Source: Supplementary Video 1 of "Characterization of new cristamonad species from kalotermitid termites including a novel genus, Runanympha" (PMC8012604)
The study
The authors examine parabasalian flagellates (class Cristamonadea, single-celled symbionts) from the hindguts of wood-feeding kalotermitid termites collected in Peru and Ecuador, using light microscopy, scanning electron microscopy and ribosomal RNA gene sequences. The hosts are species of Rugitermes, Comatermes and Calcaritermes.

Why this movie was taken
It documents the live appearance of the cells. It is a compilation of clips of multiple cells, which the authors assign to Devescovina, Macrotrichomonas and Runanympha. Hindgut contents were suspended in Trager's medium U and filmed by differential interference contrast (DIC) on a Zeiss Axioplan 2 with a Canon XL H1S video camera. No fluorescent marker is described; DIC shows relief from refractive differences, so colour is not a reporter. No experimental treatment is described. Clip order, magnification, frame interval and playback speed are not stated, and no label, clock or scale bar is visible in the first and last frames. The last frame is darkened, so which species it shows is unsure.

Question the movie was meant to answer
What do the live cells in each clip look like in body shape, surface and internal features, and flagella, and how do they move?

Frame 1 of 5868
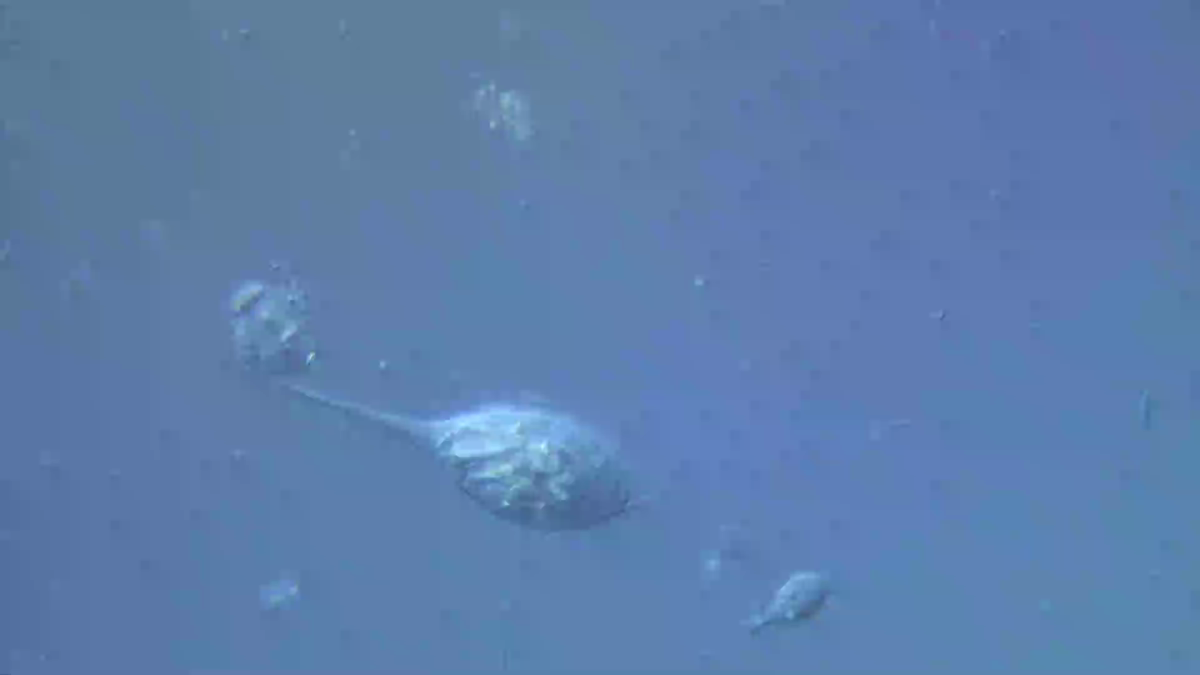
These cells are parabasalian flagellates, anaerobic symbionts that live in the termite hindgut. In related species, they engulf wood fragments, digest them in food vacuoles and ferment the products with hydrogenosomes, releasing acetate that the termite can use. In a typical devescovinid, basal bodies at the front anchor a few forward-beating flagella and one trailing flagellum, which lies along a stiffening ribbon, the cresta. A microtubule shaft, the axostyle, runs the length of the cell, and the parabasal body (Golgi) winds around it. The untreated live cells let the authors compare this architecture, and how it produces movement, among Devescovina, Macrotrichomonas and Runanympha.

Here the large cell is intact and clearly polarized. Its plump body narrows into a long, straight posterior tail, probably the axostyle drawn out in a thin sleeve of cytoplasm. Refractile bodies crowd the middle and rear, most likely ingested wood in vacuoles, while the smoother opposite end bears a faint projection that may be flagella, marking it as the front. DIC does not resolve the nucleus, cresta or parabasal body here, so the genus stays open. A much smaller tapered cell nearby is probably another flagellate. Whether either is swimming cannot be judged from one frame.

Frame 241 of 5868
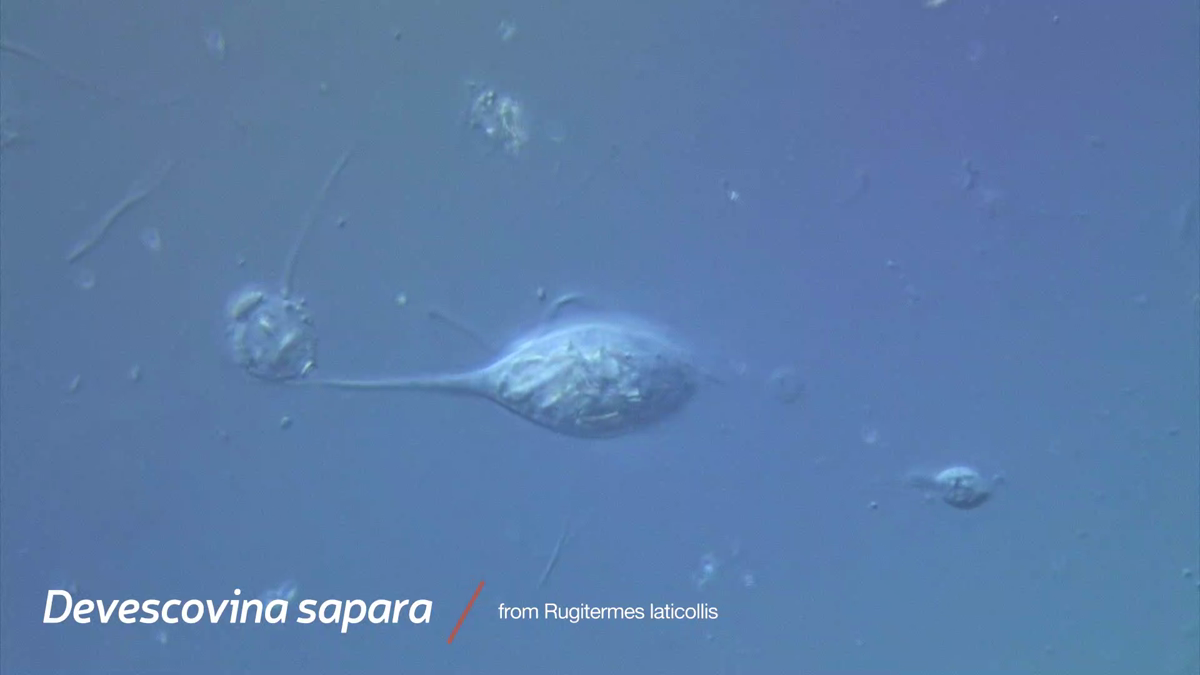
The large cell swims slowly, more by swinging than by advancing, and the caption settles its genus: *Devescovina sapara* from *Rugitermes laticollis*. Its long axis turns through nearly 20 degrees, mostly in the first half, which sweeps the body sideways by about 0.4 of its length (tail excluded). Head-first progress is only about a third of a body length. Nearby debris and the round, inclusion-filled body keep their places, so flow does not explain the movement. The tail lies against that round body and slips forward along it, so contact there may act as a pivot. Midway, a small tuft of flagella splays from the smooth end, confirming it as the front; their beating probably pulls and steers the cell.

The body and straight tail turn together with little bending, as expected if the axostyle stiffens the cell. The angular inclusions stay packed inside, supporting ingested wood. A fine filament off the rear flank could be the trailing flagellum, but similar loose filaments, probably bacteria, lie nearby, and sharper video partly explains why they show now.

The smaller flagellate reorients repeatedly and travels several of its own lengths, so it too is swimming.

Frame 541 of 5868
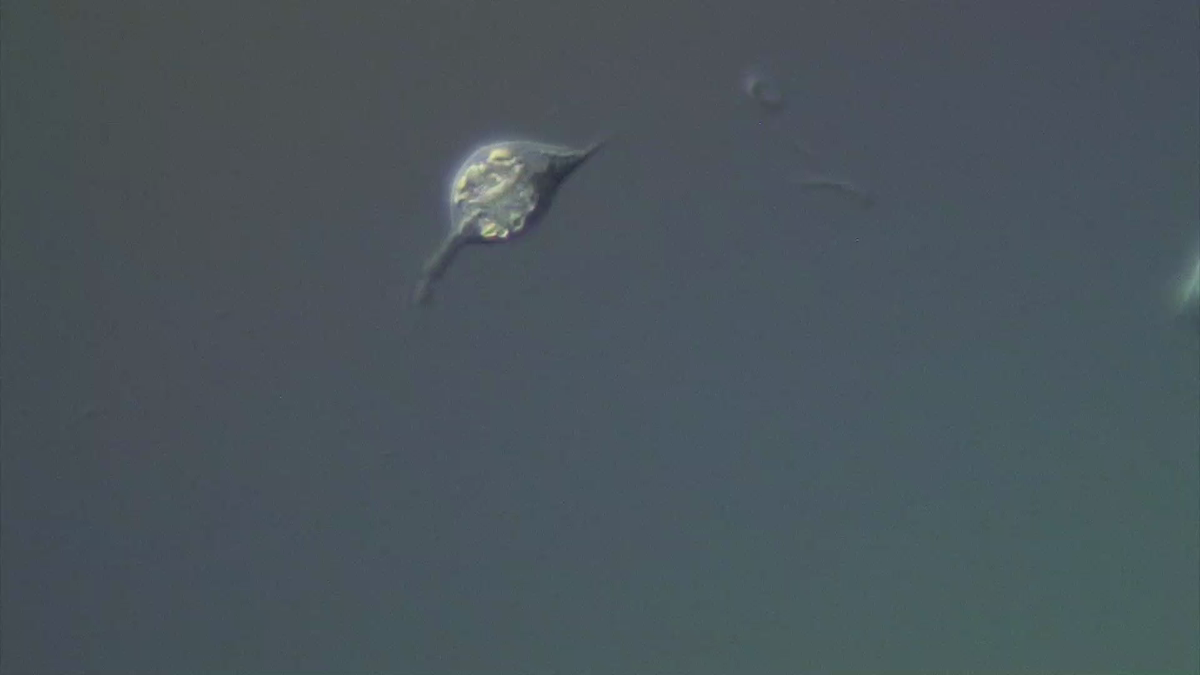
These are successive individual flagellates rather than one cell changing shape: the surroundings switch repeatedly, so the rounder bodies and shorter tails cannot be read as contraction. A second cell, still under the *D. sapara* caption, turns its axis slightly but makes little headway. Fine flagella fan from its smooth front, probably beating without much net thrust. Its tail blurs and later seems to end in a hook, so either the tip is flexible or a filament overlaps it; shifting focus leaves this open.

The next cell also holds position while its inclusions change appearance, through either rolling or refocusing. Slender filaments lie along its tail and flank, possibly attached bacteria, with a trailing flagellum perhaps among them.

The last cell is globular and packed with refractile, probably woody inclusions, which may help round it out. It tapers to a point at one end and a thicker, blunter extension at the other. Without visible flagella or a caption, its polarity and species remain uncertain.

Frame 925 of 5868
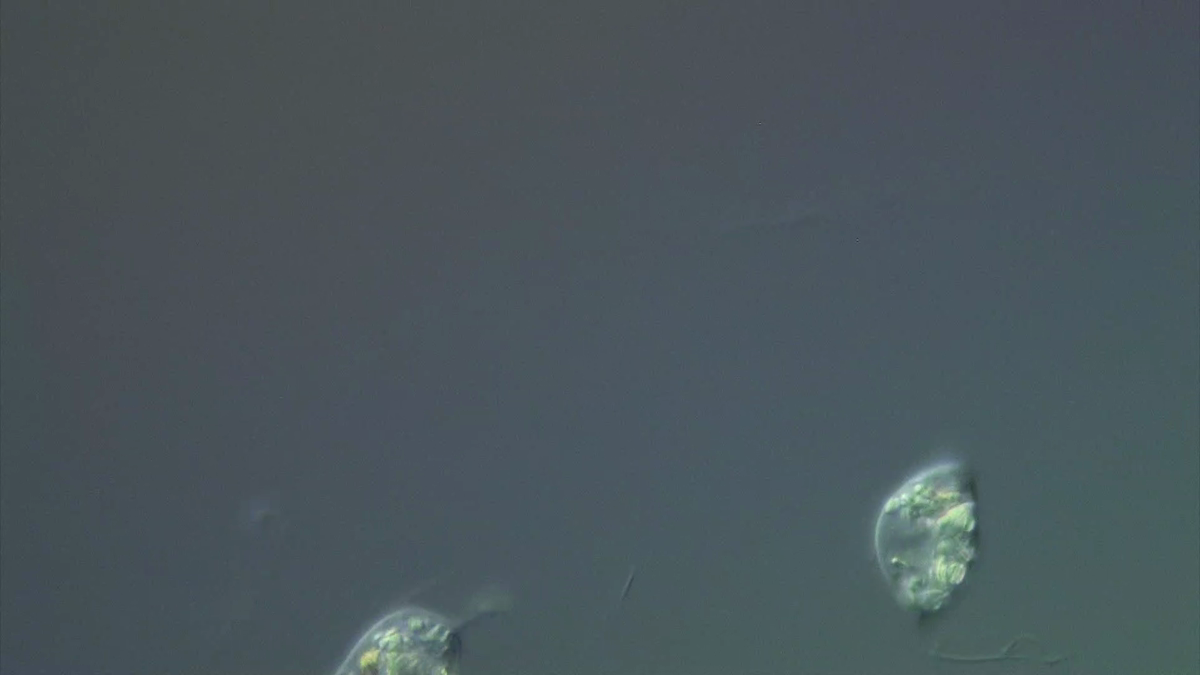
These cells are *Devescovina aymara* from *Rugitermes* sp., as the caption now shows. The globular cell rotates its axis and leaves the view, but loose debris streams sideways with it, so much of that travel is drift. Relative to the debris it still gains nearly a body length toward its tapered end, so that end is probably the front and the thicker extension the posterior, axostyle-supported tail. This tentatively settles the polarity I left open.

A different cell follows, recognisable by an amber inclusion. Its body stays in place through changes of focus, its narrow shaft projecting opposite the tapered end and carrying small attached material, possibly bacteria. A filament arches along its flank and changes position between views, as a trailing flagellum would. A third cell, half in view, swings its tapered end round and shows a long, fine filament trailing from the tip, probably a flagellum, which supports the same polarity.

The half-moon neighbour keeps its wood-like inclusions to one side, with a wavy filament near its tip that may be a flagellum or a bacterium. Late on, the amber and half-moon cells shift together with the nearby filaments, which indicates stage movement, not swimming.

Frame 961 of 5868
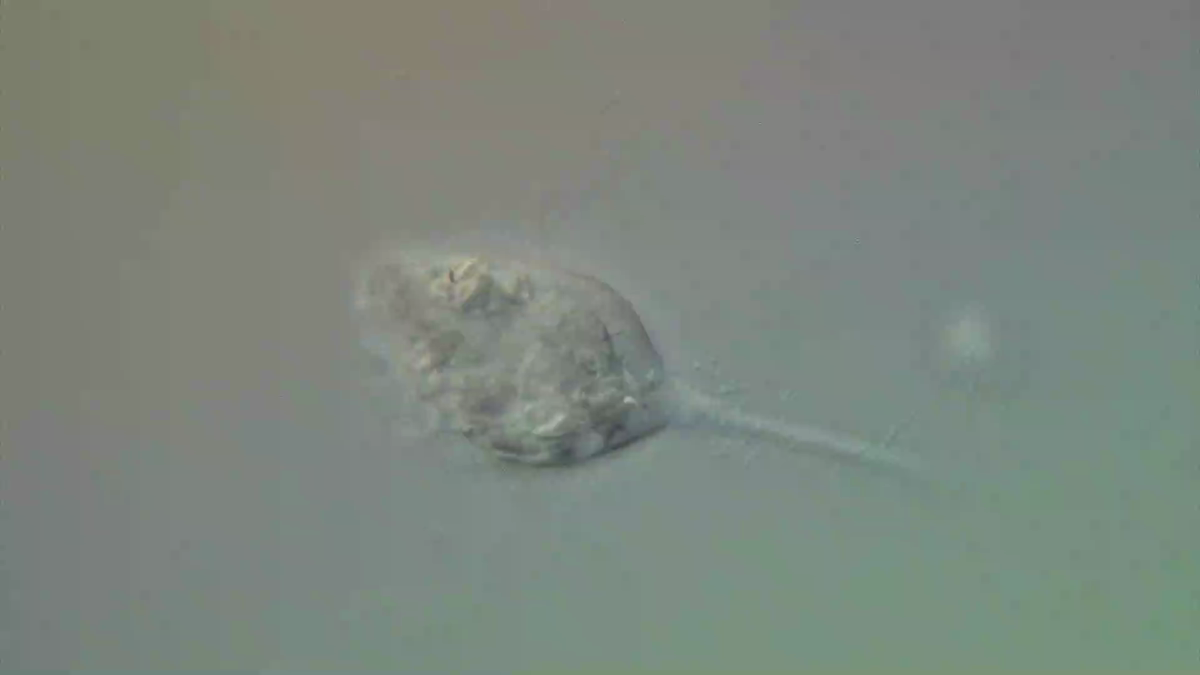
The *D. aymara* cells do not swim in this stretch: both, and the loose filament between them, shift together by the same amount, so the stage is moving. The amber-inclusion cell comes fully into view with its narrow shaft still directly opposite its tapered end, which fits the polarity I proposed. An editing fade then ends the clip.

A different individual follows, and with no caption its species is open. Its swollen body narrows abruptly into a slender, nearly straight shaft almost as long as the body, probably the axostyle in a thin cytoplasmic sleeve. That would make the blurred, tapered opposite end the front, though no flagella are resolved there. Wood-like inclusions fill most of the body, leaving a clear zone of cytoplasm near the shaft's base. Fine rods lie beside and across the shaft, possibly attached bacteria, as on earlier cells, although free bacteria would look similar. Its swimming cannot be judged yet.

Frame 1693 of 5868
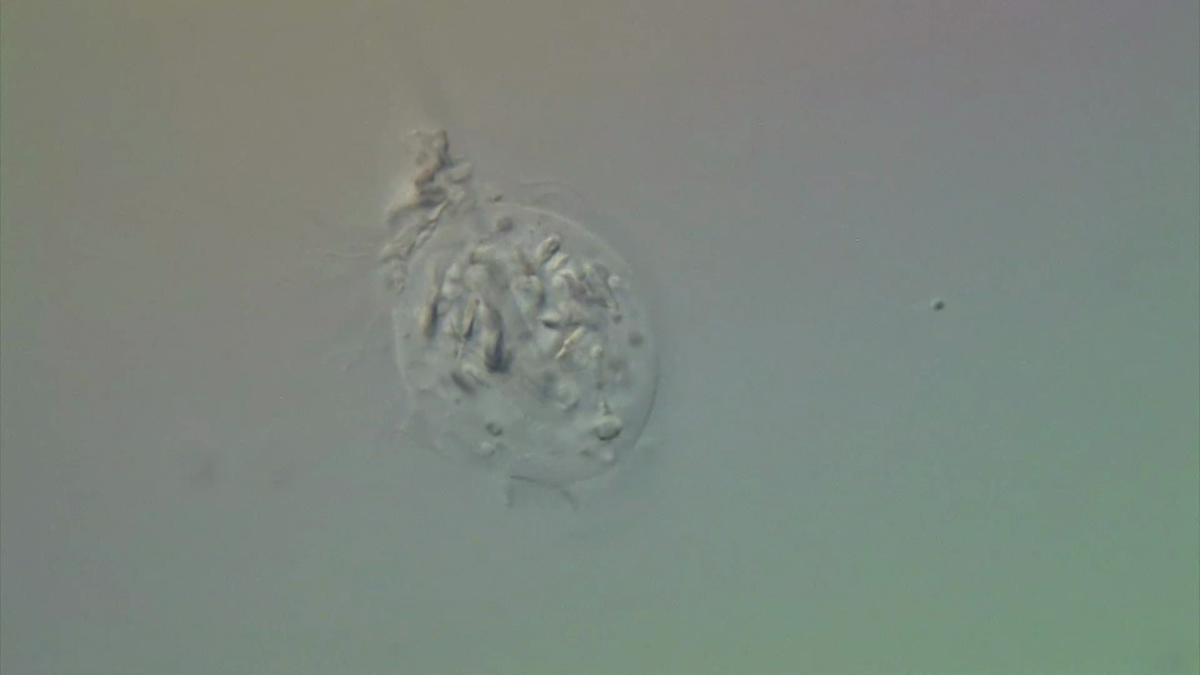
The shafted cell is *Macrotrichomonas ashaninka* from *Comatermes perfectus*, as the caption now shows, and it rocks without making headway. Body and shaft swing together through a little over ten degrees and back while the focus moves, and the shaft stays straight, which fits axostyle support. A long, curved filament repeatedly appears in the medium over one flank, each time as a differently placed arc. It could be the beating trailing flagellum, though a motile spirochete is possible because its base is not resolved. Fine filaments along the shaft base and flank are possibly attached bacteria, and several short, curved projections near the presumed front remain unidentified.

A rounder individual follows, uncaptioned but probably the same species. It also stays put, and its changing outline and inclusions reflect focus or slight rolling. Elongated, probably woody particles lie separated in clear cytoplasm, so the cell may be swollen or flattened, though its margin looks intact. A clump of material clings to one pole. From the opposite pole a long strand extends at some focal depths, at different angles, where the outline narrows to a point; it could be flagella or a thin shaft, so the polarity stays unsettled. Short projections beside it could be attached bacteria or folds.

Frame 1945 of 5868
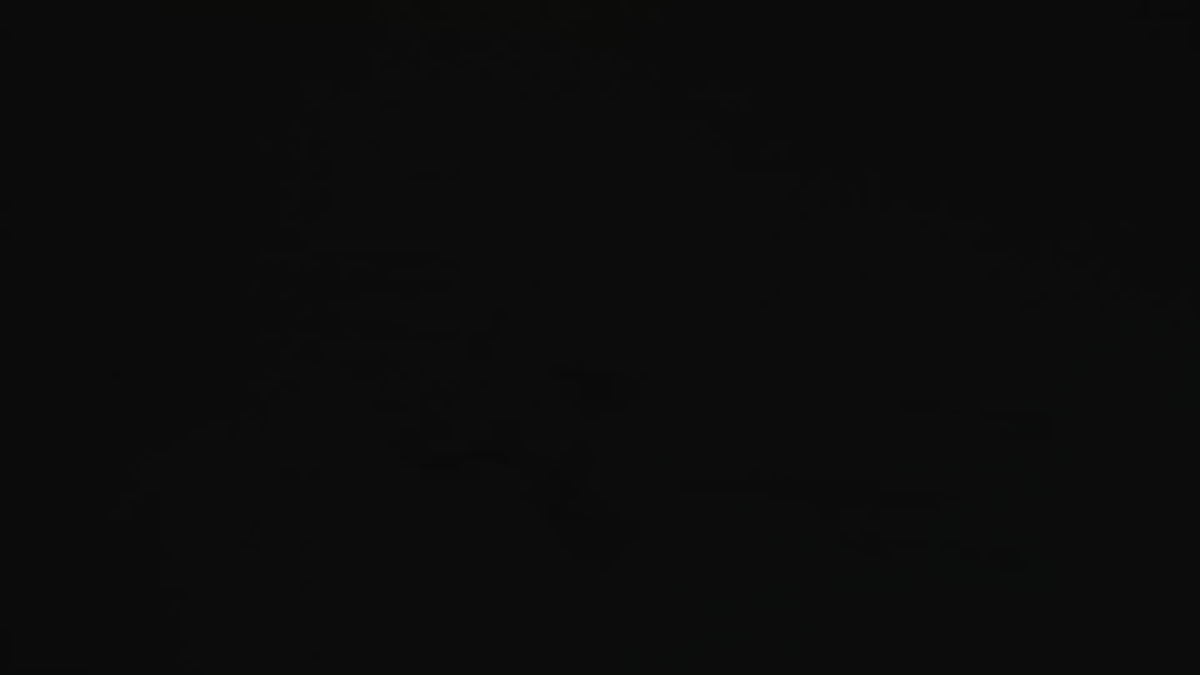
This *Macrotrichomonas*-like cell, uncaptioned and a new individual rather than the round one, does not propel itself forward. Against a steady wood-like fragment it slips about a third of a body length tail-first while turning slightly, so any flagellar beating gives no net forward thrust. Its slender shaft, probably the axostyle in a thin sheath, stays straight opposite a tapered end but swings by roughly 20 degrees, most of it late, so the shaft either pivots at its base or tilts in depth. Short, fine projections fray from the tapered end, probably flagella, supporting it as the front.

The body margin is lobed and uneven, and a clear bulge near the front sharpens and blurs. Slow deformation is possible, but rolling and refocusing would also change the outline and inclusions. A clump on a stalk starts beside the shaft base and ends farther forward along the flank, so it does not simply turn with the cell: the body may roll or slide past it, or the surface carrying it may move. Other parabasalians take up wood near the rear, but no engulfment is visible.

A much smaller flagellate swims past the front and away, turning on its way, which shows active motility in the same medium. The clip then fades out.

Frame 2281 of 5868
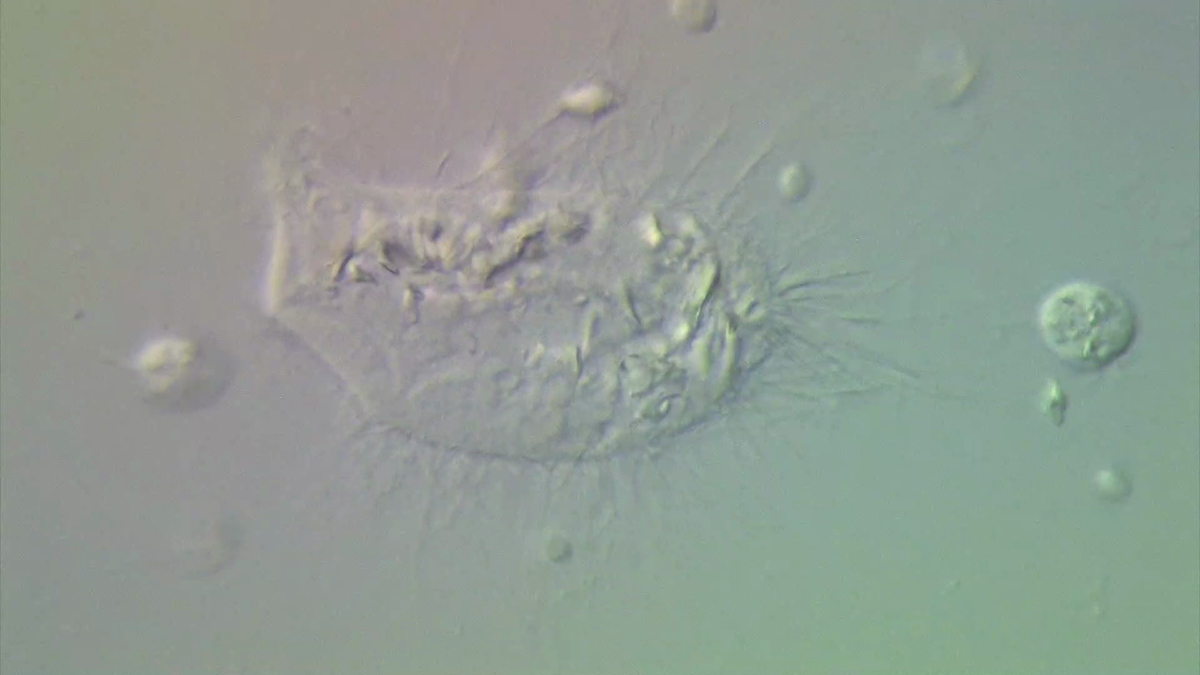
The cell is now captioned *Macrotrichomonas secoya* from *Calcaritermes temnocephalus*, and it sends waves down one flank without swimming. Its inclusions and neighbours hold place while a scalloped bump forms beside the narrow front and travels steadily rearward along the thin, concave margin, leaving a smooth arc behind it. A second wave follows about 130 frames after the first, and a third about 130 frames later, each starting as the last fades at the rear of the margin. This is probably the broad cresta and its trailing flagellum undulating from base to tip, and the wavy line riding in the bump and behind it is probably the flagellum itself. Playback speed is unstated, so the interval cannot be turned into a beat rate, and without headway the cell may be stuck or flattened.

Fine filaments, probably flagella, leave the narrow end beside a clear oval that could be the nucleus, marking the likely front. A straight spike opposite could be the axostyle tip or attached filaments. The long hairs fringing the body are probably ectosymbiotic bacteria, far denser than on earlier cells.

A different, uncaptioned individual follows, similarly fringed, with thicker filament tufts at its rounded, wood-packed pole, probably the rear. A smooth ridge at the other end may be the cresta edge.

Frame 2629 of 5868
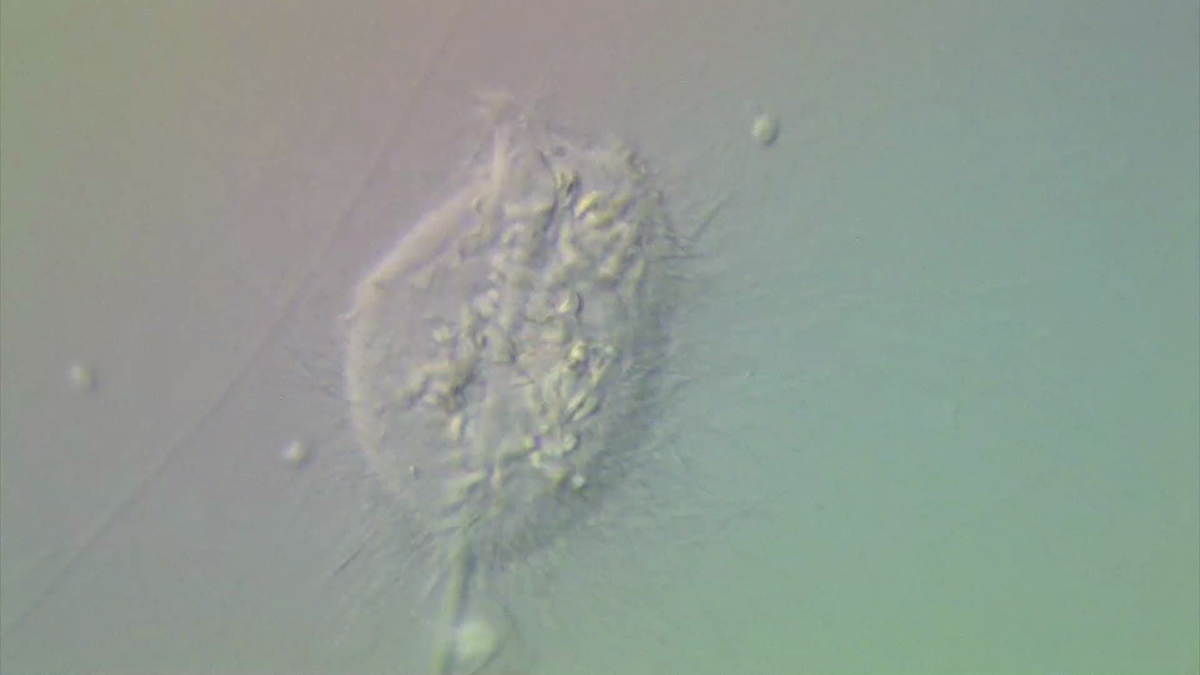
The fringed *Macrotrichomonas*-like cell moves a slow wave along its front margin without swimming. The corner where the smooth ridge meets the flank creeps rearward over about 160 frames, the ridge lengthening and tilting as it goes, and a new corner forms near the tip before the first is lost and then follows the same path. The wood-packed rear and neighbours barely move. This fits a cresta and trailing flagellum undulating from front to rear; late on, a fine arc runs back from the corner across the flank, probably the flagellum or the cresta edge. The wave looks slower here than in the previous cell, although playback may differ between clips.

Focus also shifts to another depth, so the apparent change in inclusions is not digestion or rearrangement. It exposes a clear oval, probably the nucleus, at the front, with a row of evenly spaced bands directly behind it, too regular for wood fragments. They are probably turns of the parabasal body, the Golgi, wound around the axostyle, although the axostyle itself is not resolved there. The straight spike at the rear, reaching toward the round body, could be the axostyle tip or a bundle of attached filaments.

A different, uncaptioned cell follows, with a similar bacterial-looking fringe. Its stout posterior shaft seems to continue inward as an axial column, probably the axostyle. A ridge slopes back from the opposite, tufted end, supporting that end as the front and the ridge as cresta.

